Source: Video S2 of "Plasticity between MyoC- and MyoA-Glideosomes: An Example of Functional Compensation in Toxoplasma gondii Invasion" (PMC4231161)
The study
The authors tag, delete or deplete parts of the actomyosin machinery (glideosome) lying under the surface of Toxoplasma gondii tachyzoites, and test growth, egress from host cells, gliding and invasion. Myosin C (MyoC) was already known to localise at the posterior end of the parasite.

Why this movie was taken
It shows parasites whose MyoC gene was knocked out (label: MyoC-KO), in an induced egress assay on a host cell layer; Video S1 is the wild-type counterpart. The egress assays in the paper use the calcium ionophore A23187; the inducer and host cell type (fibroblasts or Vero cells are used) are not stated for this movie. Single greyscale panel, apparently transmitted light, no fluorescent marker described. The caption says two frames per second, played at 50; the printed clock (min:s) runs from 00:00 to 05:01. Scale bar 10 µm.

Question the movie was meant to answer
How do parasites lacking MyoC behave during induced egress, and can they twirl (rotate on the spot with the posterior end touching the substrate)?

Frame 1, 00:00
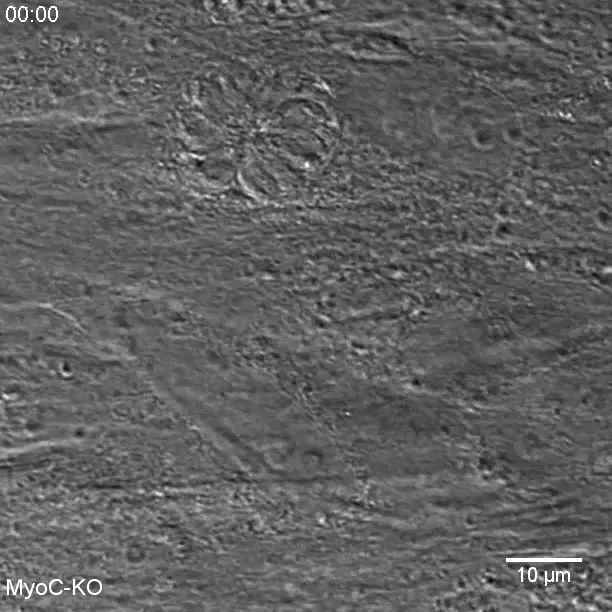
An intact rosette of MyoC-knockout tachyzoites still sits inside its host cell, probably within a single parasitophorous vacuole. Plump bodies radiate from a common centre in a cluster about 20 µm across, so these mutants have evidently invaded and multiplied without MyoC. In such rosettes, the daughters' posterior ends typically stay joined around a residual body, with their apical ends outward. The surrounding host cells are flat and spread, with granular cytoplasm and smooth areas holding round nucleoli, probably nuclei; their fibrous, elongated look suggests fibroblasts.

From other work, a calcium rise makes tachyzoites secrete micronemes, releasing a perforin that damages the vacuole membrane and adhesins that reach the parasite surface. Beneath the plasma membrane, myosin A, anchored to the inner membrane complex, pulls on short actin filaments coupled to these adhesins, driving the parasite forward. MyoC sits at the posterior end, the end that touches the substrate during twirling, so its loss could plausibly impair egress or that movement.

No parasite is recognisably free outside the vacuole, and the vacuole's outline is unbroken as far as transmitted light can show. The parasites therefore appear to be before egress, although one frame cannot show whether calcium signalling has begun or whether they are already moving.

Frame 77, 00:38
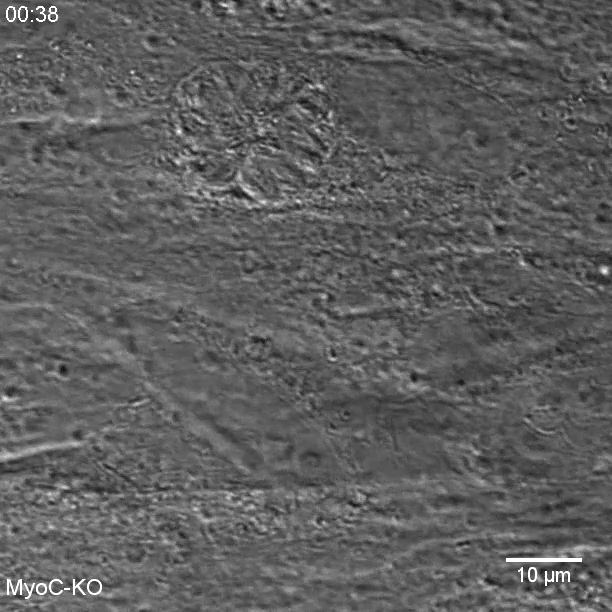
The MyoC-knockout parasites stay packed in their rosette through these 38 seconds, with bodies still radiating from the same centre and none gliding out or breaking away. The cluster keeps its size and position in the host cell. Its internal texture and upper margin look different now, but the host cells' edges and granules sharpen and fade over the same period, so a drifting focal plane explains this at least as well as parasite movement.

If inducer is already present, the calcium signal has not yet produced visible motility or scattered the rosette. Microneme secretion or early vacuole permeabilisation could still be under way, since neither need be visible without a label. This wait is not evidence of an egress defect: in other work, ionophore-induced egress can take from under a minute to several minutes, and the time of addition is not given here.

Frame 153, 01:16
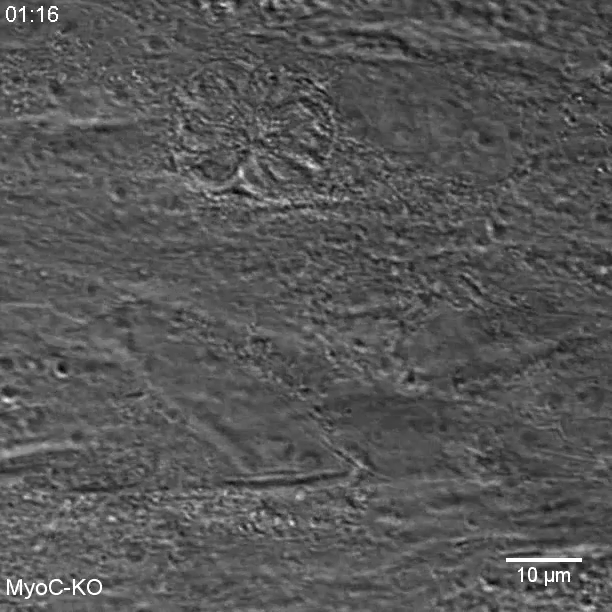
The MyoC-knockout parasites still hold their rosette, and the visible response in this interval comes from the host cells instead. Below the infected cell, two uninfected borders that meet at a corner become sharp ridges: the oblique one from about 00:57, the horizontal one mainly by 01:10, and that one lengthens to 01:16. This stepwise, local change suggests host edges folding, lifting or pulling taut. If an ionophore is present, it would also raise calcium in the host cells, and calcium-driven actomyosin contraction could do this. Slow focal drift probably adds to it, since the nucleus beside the rosette also gains a clearer outline.

Individual parasites and the cleft between them at the lower margin are easier to make out, but the cluster stays about 20 µm wide and no body leaves its place. Drifting focus or early vacuole changes could explain that clarity. No motility or egress is visible yet, so twirling remains untested.

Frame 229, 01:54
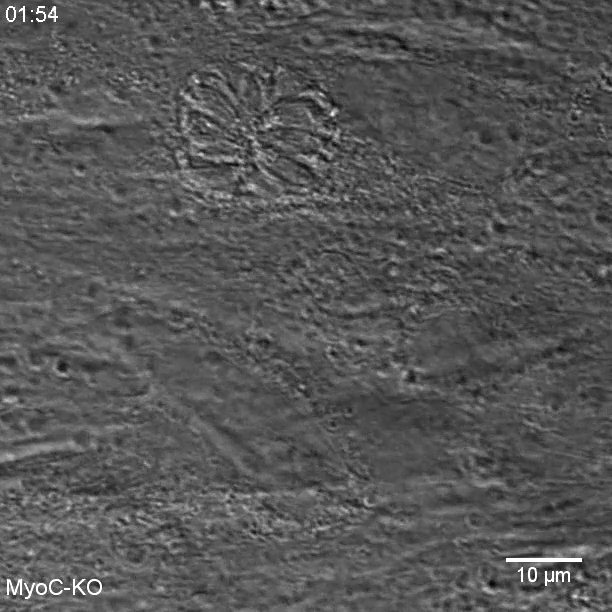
The MyoC-knockout parasites are still in their rosette nearly two minutes into the recording. Their bodies still converge on one centre and none has left, so the posterior connections typical of a rosette have probably not yet been broken by gliding. Individual parasites stand out better from about 01:42, especially those on the lower left, whose straight long sides become distinct by 01:48. The cleft at the lower margin fades by 01:54. Small shifts of the parasites or a change in the vacuole contents could contribute, but the neighbouring nucleus loses its outline over the same period, so a changing focal plane is the simpler explanation.

The sharp host borders below fade too, the horizontal one mostly by 01:28. This weakens my earlier suggestion of calcium-driven contraction: a sustained pull should have persisted, so a brief fold or focal drift fits better. Neither egress nor twirling can be judged yet.

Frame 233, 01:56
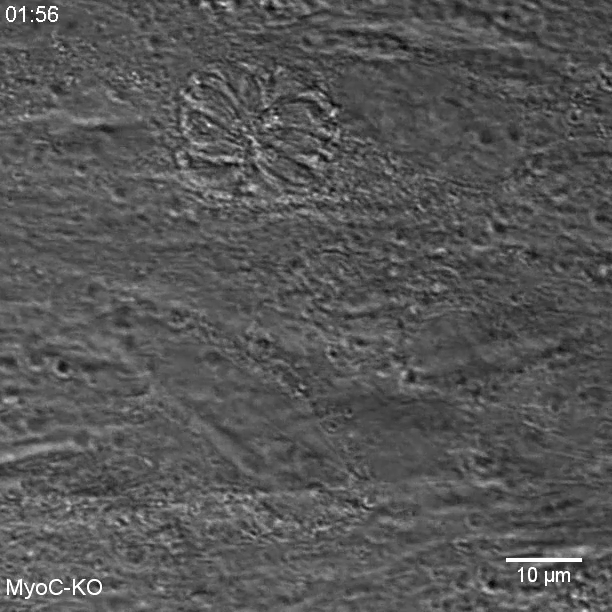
The MyoC-knockout parasites do not visibly change over these two seconds. They still radiate from the same centre, and none slides along its neighbour, turns, or pushes out the edge of the rosette. Gliding tachyzoites usually cover about a micrometre or more per second, so a parasite with a fully engaged motor and room to move should have shifted noticeably even in this short time. The motor is therefore probably not yet driving sustained movement here, although an intact vacuole or the posterior connections could also hold active parasites in place.

A small rounded profile at the rosette's lower-left corner looks slightly crisper, but so does the lower border of the neighbouring host nucleus. A small focal shift is enough to explain both, so this is not evidence of an apical end starting to protrude.

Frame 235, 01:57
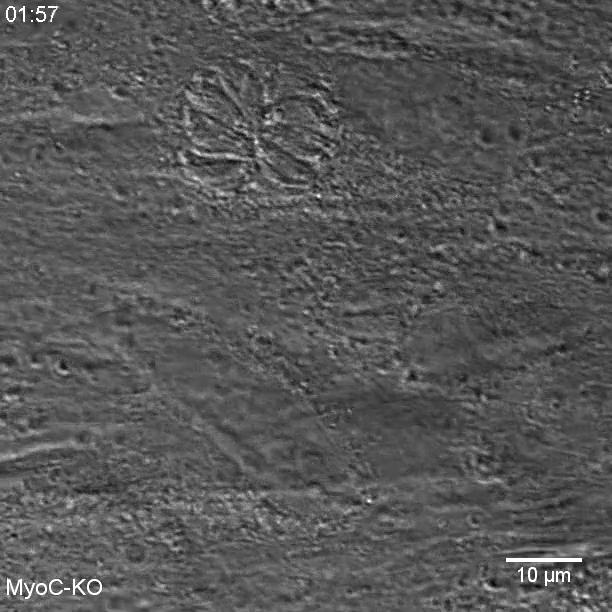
The MyoC-knockout parasites remain joined in their rosette, with no clear displacement over this second. Their boundaries now look cleaner and converge on a tighter point, and a plump body at the lower left is better outlined. The cluster's width and the bodies' orientations are essentially unchanged. The convergence fits posterior ends still held together, probably around a residual body, although that structure cannot be identified without a label.

The neighbouring host nucleus changes in the same step: its nucleoli sharpen while its lower border fades. Granules elsewhere in the host layer change too, so a shift to a different optical section explains most of the parasites' new appearance. The rounded profile at the rosette's lower-left corner also loses its shape, which further weakens any reading of it as an emerging apical end. A slight change in parasite shape cannot be excluded, but sustained gliding, egress and twirling are still not visible.

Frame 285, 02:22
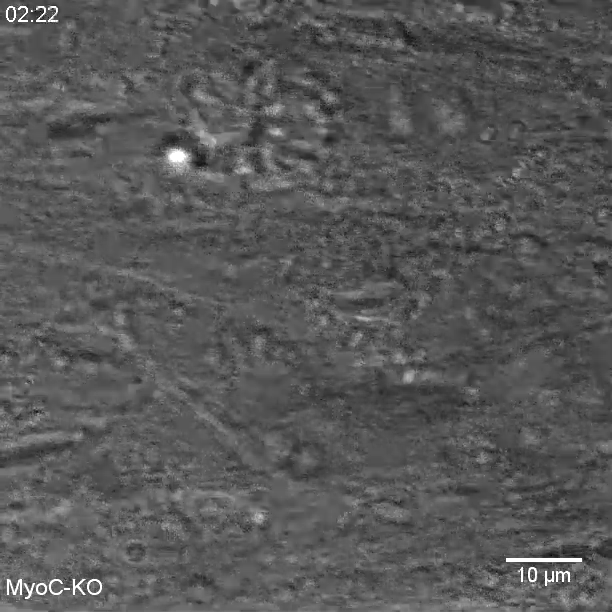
A local change has begun at the rosette's lower-left corner, probably the first sign of a MyoC-knockout parasite pushing out of its vacuole. From about 02:10 a highly refractile spot appears at the outer end of one parasite. It grows to a round body about 1.5 µm wide by 02:18, having shifted outward only about a micrometre. Apical ends typically face outward in a rosette, so this could be a parasite's tip seen nearly end-on as it rises through the host cell. A membrane bleb or vesicle is also possible, as no complete parasite body can yet be traced to it.

If it is a tip, calcium-triggered secretion and the MyoA motor have probably engaged without MyoC. The earlier dismissal of the rounded profile here may therefore have been too firm. At 02:22 a large focal shift blurs the whole host layer, so the spot's further enlargement and the rosette's lost outlines are not reliable evidence of growth or dispersal. The other parasites held their radial arrangement through 02:18, so no complete egress or twirling is shown yet.

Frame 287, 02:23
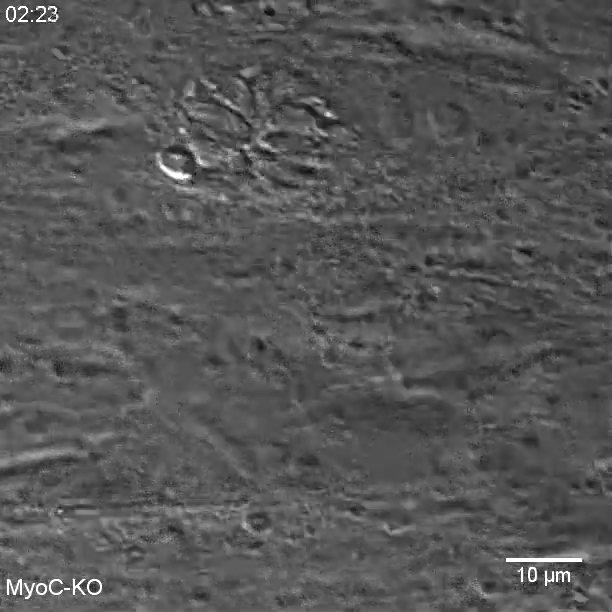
The refractile body at the rosette's lower-left corner is probably a MyoC-knockout parasite coming out steeply tilted, seen nearly along its long axis. Back in focus, it is a slightly oval profile about 5 µm across whose rim is bright on one side. That is too broad for an apical tip alone, but fits a whole tilted tachyzoite with its refractive halo. The compact bright spot was probably light focused by this body, so true growth cannot be measured across the focal jump.

If so, this parasite has crossed the vacuole edge ahead of its siblings, which would mean that calcium-triggered secretion and MyoA traction have engaged without MyoC. A bleb of host membrane, pushed out by cytoplasmic pressure after a calcium rise or parasite perforin damage, could look similar in one frame and is not excluded.

The other MyoC-knockout parasites still converge on a common centre, confirming that the lost outlines at 02:22 were defocus. Egress would therefore be starting with one parasite while the rosette holds; gliding and twirling are not shown yet.

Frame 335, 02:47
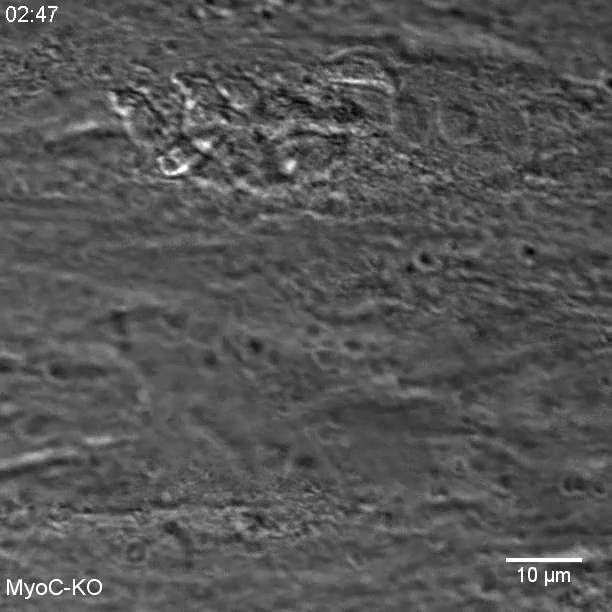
The MyoC-knockout parasites are now moving, and their rosette is breaking up, so egress has begun without MyoC. By 02:35 parasite outlines have spread beyond its left side. At 02:37 a parasite's tip appears at the upper right, and it lies as a slender body nearer the neighbouring nucleus by 02:47. The common centre is gone and the cluster spans over 30 µm, while nearby host nuclei stay recognisable, so defocus alone cannot explain this.

The lower-left body is a tachyzoite, not a bleb: it tapers to about 7 µm by 02:27, shortens to an upright profile, then stretches out again by 02:36. From 02:36 to 02:39 its tapered free end sweeps about 110° clockwise in this view while its blunt end hardly moves. It stands end-on at 02:40–02:42, then leans out on the opposite side by 02:46. A one-way sweep around a blunt, probably posterior end, followed by righting, is how a twirl should begin, although the direction is lost while it is end-on.

Calcium-triggered adhesin secretion and MyoA probably drive this movement, breaking the posterior connections. The abrupt change after two quiet minutes fits a triggered response.

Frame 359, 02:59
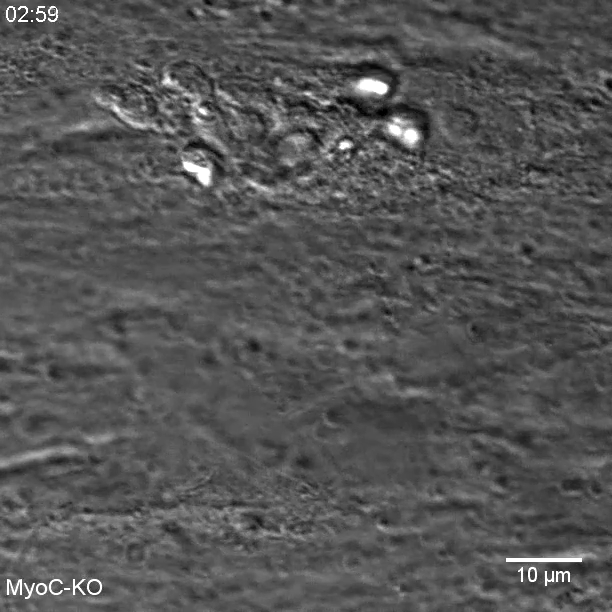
One MyoC-knockout parasite now twirls through a full turn, so MyoC is not required for twirling here. At the lower left, its tapered free end sweeps clockwise in this view, second by second, from 02:50 to 02:59, through about 380° in 9 s. It stands nearly upright at 02:51–02:52, leans over and lies longer from 02:54, and is short again by 02:59. Its blunt end drifts only about 2–3 µm, and that shape makes it probably the posterior. In other work, wild-type tachyzoites twirl clockwise, upright on the posterior end (PMC3906025). MyoA pulling adhesins around the attached end could supply the torque, although no motor is labelled.

Two siblings emerge beside the host nucleus. The first lies oblique until 02:51, swings up as a curved crescent at 02:53, lies oblique again at 02:55, stands end-on at 02:56 and tilts again by 02:59, all within about 5 µm. The second crescent emerges just below it from 02:55 and also looks steep by 02:59.

Other parasites remain in the broken cluster. A small bright spot appearing inside it at 02:55 may be another tip emerging.

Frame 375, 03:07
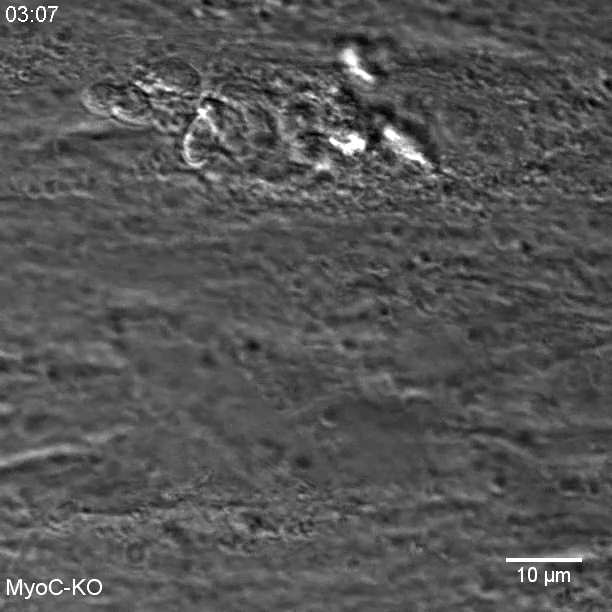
A second MyoC-knockout parasite, the one leaving beside the host nucleus, now rotates on the spot. It tips over from its short, steep profile by 03:02. Its free end then sweeps steadily clockwise in this view, through more than a quarter turn by 03:07, while its other end stays within about a micrometre. The sense matches the lower-left parasite's full turn, which supports motor-driven twirling over random flexing. MyoA could supply the torque. The fixed end is probably posterior, although the host exit site could also be gripping it.

The lower-left parasite continues its cycle: its tip points away from the cluster's lower edge at 03:01–03:02, sweeps about 100° clockwise by 03:04, and the body stands end-on again at 03:05. It then tips down into a flatter teardrop by 03:06–03:07, so the rotation is slowing or pausing.

The uppermost parasite keeps switching between short and elongated profiles while shifting 3–4 µm from the vacuole, so its attachment point probably slips or moves. The small bright spot noted earlier widens into a lobed, refractile body, supporting another emerging parasite. Others remain in the broken cluster, so egress is staggered.

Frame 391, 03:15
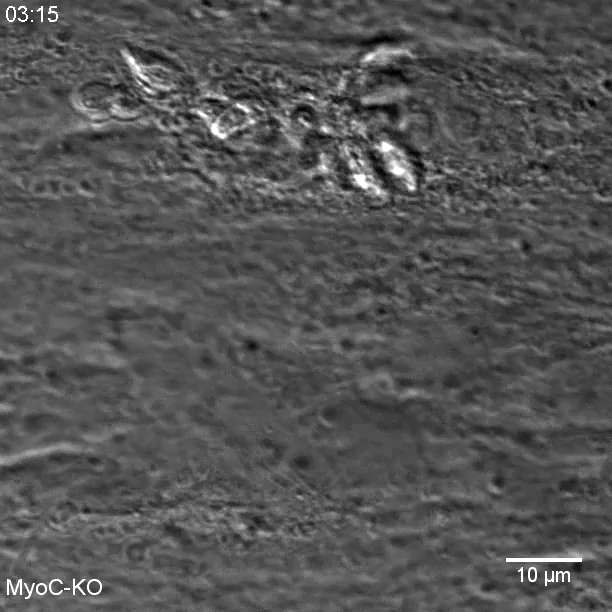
The MyoC-knockout parasites continue their staggered egress, and the new activity is mostly parasites emerging and tipping over rather than full rotation. The lobed body in the cluster proves to be a tachyzoite: it slants outward by 03:11, and by 03:14 it lies as a slender body about 7 µm long, parallel to its neighbour. That neighbour, the one that swept through a quarter turn earlier, advances only about 20° further clockwise and nearly stalls, so its rotation is intermittent and it has not completed a turn.

The uppermost parasite stands compact and upright from 03:08 to 03:12, then drops flat by 03:14. It holds its position while upright, which fits attachment by one end, as in twirling. A second elongated profile appears beneath it, probably another parasite.

On the far left, a parasite becomes sharply tapered and its narrow end, probably apical, points outward by 03:15. The lower-left parasite, which twirled earlier, stops turning; its teardrop gives way to a shorter profile nearer the cluster, by tilting or retreating. MyoA-driven traction, repeatedly gripping and slipping, could explain these stop-and-go movements.

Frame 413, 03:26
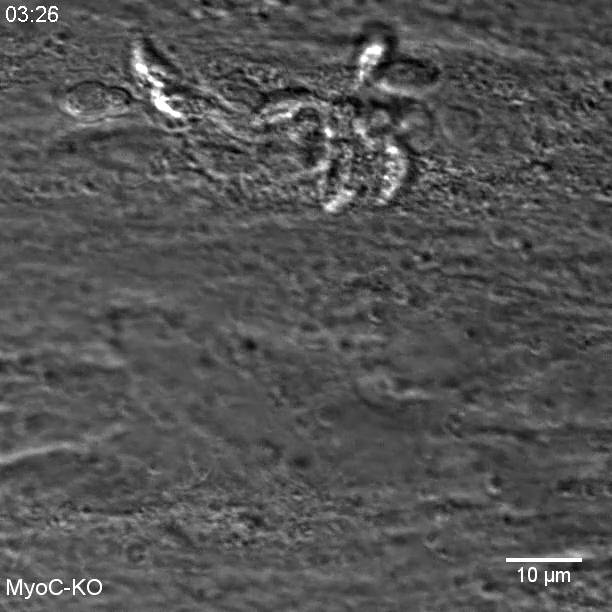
The MyoC-knockout parasites turn again, and the two below the cluster now sweep the same way. Both free ends swing clockwise in this view through roughly 40–50° while their cluster-side ends shift little, and both bodies bend into crescents by 03:26. The outer one thus resumes the turn that had nearly stalled. A shared direction favours motor-driven rotation, since wild-type tachyzoites twirl clockwise in other work (PMC3906025). Neither of these two completes a turn, and the vacuole exit could be holding the inner ends.

Inside the cluster, two overlapping parasites draw apart. One oval body slides outward by about 4–6 µm over 10 s until it meets the tapered parasite at the upper left. The other stretches the opposite way, stands compact and end-on at 03:22–03:23, tips over by 03:25, then sweeps clockwise by roughly 60–70° by 03:26. The uppermost parasite does the reverse, rising from flat to steep beside a second body that shifts outward.

MyoA-powered traction probably supports both gliding and pivoting without MyoC.

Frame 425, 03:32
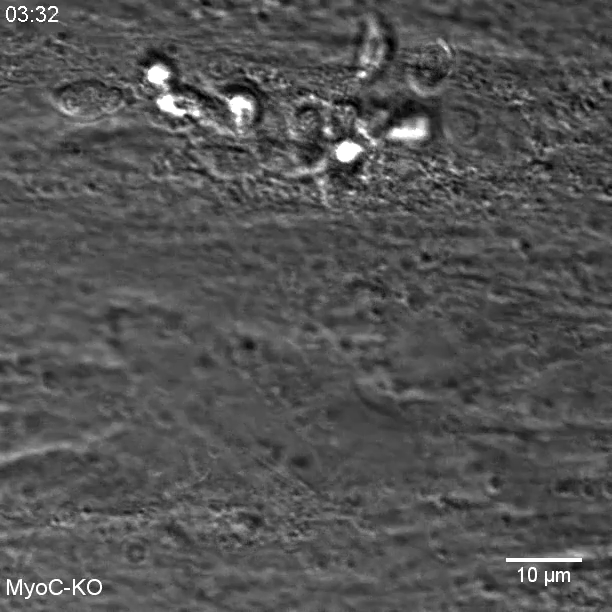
The MyoC-knockout parasites rise from lying flat to standing on end, at least three within about five seconds, the posture in which wild-type tachyzoites twirl. The crescent on the cluster's upper left keeps turning clockwise until about 03:27, shortens, stands compact and highly refractile from 03:29 to 03:31 while drifting little more than a micrometre, then tilts again by 03:32. The inner parasite below the cluster draws up the same way by 03:31. Such fast righting, then holding one spot, suggests active lifting on one attached end, probably with MyoA pulling, although which end is attached is not clear in these bodies.

The outer parasite below the cluster also lifts, but from 03:29 its free end swings back counterclockwise by roughly a quarter turn or more. Clockwise twirling is therefore not the only movement: this parasite may be recoiling or swinging back and forth about its grip.

At the far left, the overlapping pair separates as one parasite stands upright beside its neighbour. The uppermost parasite flattens again, its lower end staying put.

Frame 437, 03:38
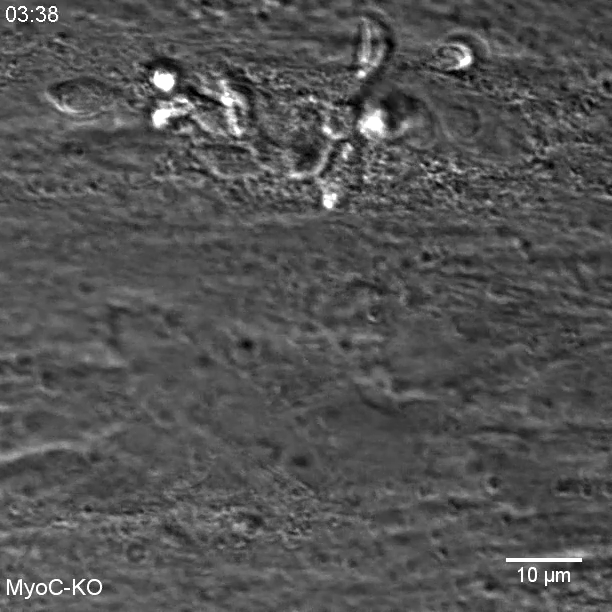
The MyoC-knockout parasites keep cycling between standing on end and lying flat, without moving far. The inner parasite below the cluster stands upright until 03:33, then tips over within about three seconds, its free end landing about 7 µm outward while its cluster-side end stays put. Its outer neighbour does the opposite, drawing up end-on by 03:35 and tilting again by 03:38. That neighbour's contact point drifts about 4 µm toward the cluster, suggesting that it slips or glides rather than being fixed at an exit hole.

The parasite beside the uppermost crescent turns more tellingly. Its long axis swings clockwise in this view by roughly a quarter turn from 03:34 to 03:37, then shortens into a refractile, curved profile by 03:38. A turn followed by lifting fits a twirl cycle, probably MyoA-driven, although it also shifts about 3 µm.

A left-hand parasite stays upright throughout, but spin around its own axis would be invisible end-on. None of these parasites completes a visible turn in this short interval.

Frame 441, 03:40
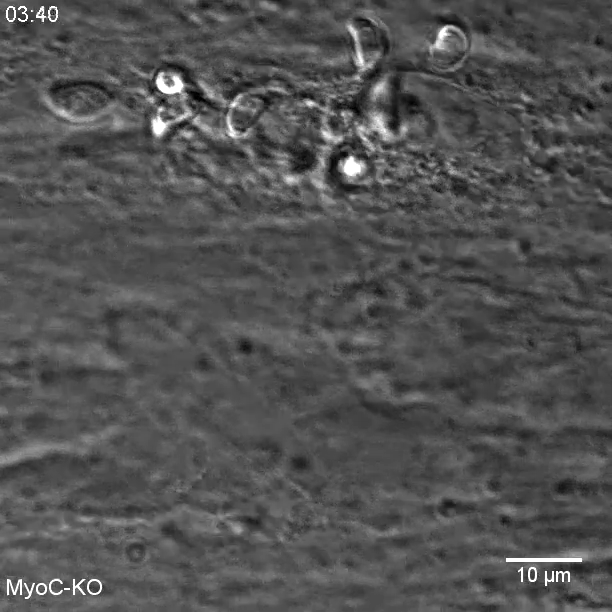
A MyoC-knockout parasite below the cluster makes a fast, clear lift: it goes from lying flat to standing on end within about two seconds. Its free end, about 7 µm out at 03:38, appears to swing roughly 40° clockwise in this view as the body shortens at 03:39. By 03:40 it is a compact, highly refractile body seen end-on, within 2–3 µm of where its cluster-side end lay. A sweep combined with righting is what a twirl should look like, and MyoA traction around one attached end probably powers it. A neighbouring body overlaps at 03:39, so the swing angle is approximate.

The parasite at the upper right, farthest from the cluster, also completes its lift, standing end-on at 03:39 on nearly the same spot. The focal plane then shifts, so its broader outline at 03:40 and the left-hand standing parasite's new ring shape need not mean tilting. Two seconds are too short to show a whole turn in either parasite.

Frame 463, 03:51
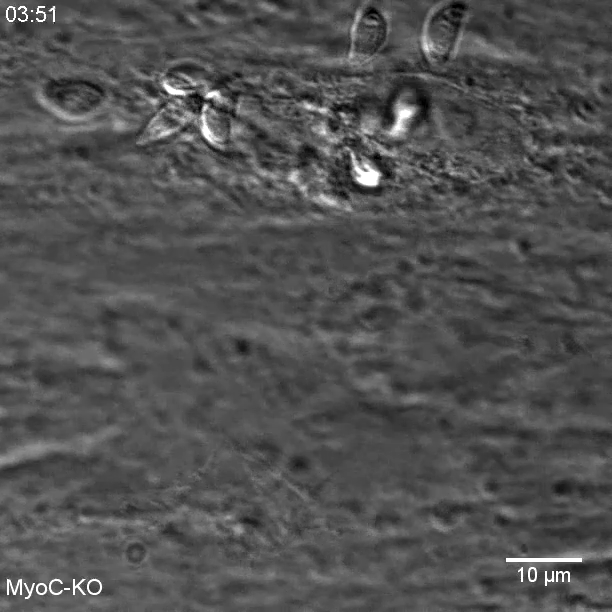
A MyoC-knockout parasite left of the cluster goes through most of a clockwise twirl. It leans to one side at 03:41, stands end-on at 03:42–03:45, tips out on the opposite side at 03:46, and its free end then sweeps about a quarter turn clockwise in this view by 03:49–03:50. Its contact point drifts about 4 µm toward the left-hand pair, so the grip slips or glides, and the direction is hidden while it stands.

The parasite below the cluster repeats its rise and fall: end-on at 03:40, tipped over by 03:42, a slender, bowed body about 8 µm long at 03:46, bright and compact again by 03:48. While down, its free end swings roughly 40° clockwise, then partly back as it lifts, with the cluster-side end staying close by. Repeating the cycle within about eight seconds favours renewed MyoA traction around an attached end over a single passive fall, although overlap with its neighbour makes identity slightly uncertain.

The left-hand standing parasite falls flat by 03:46, while the farthest-left parasite hardly moves, so motility differs between siblings.

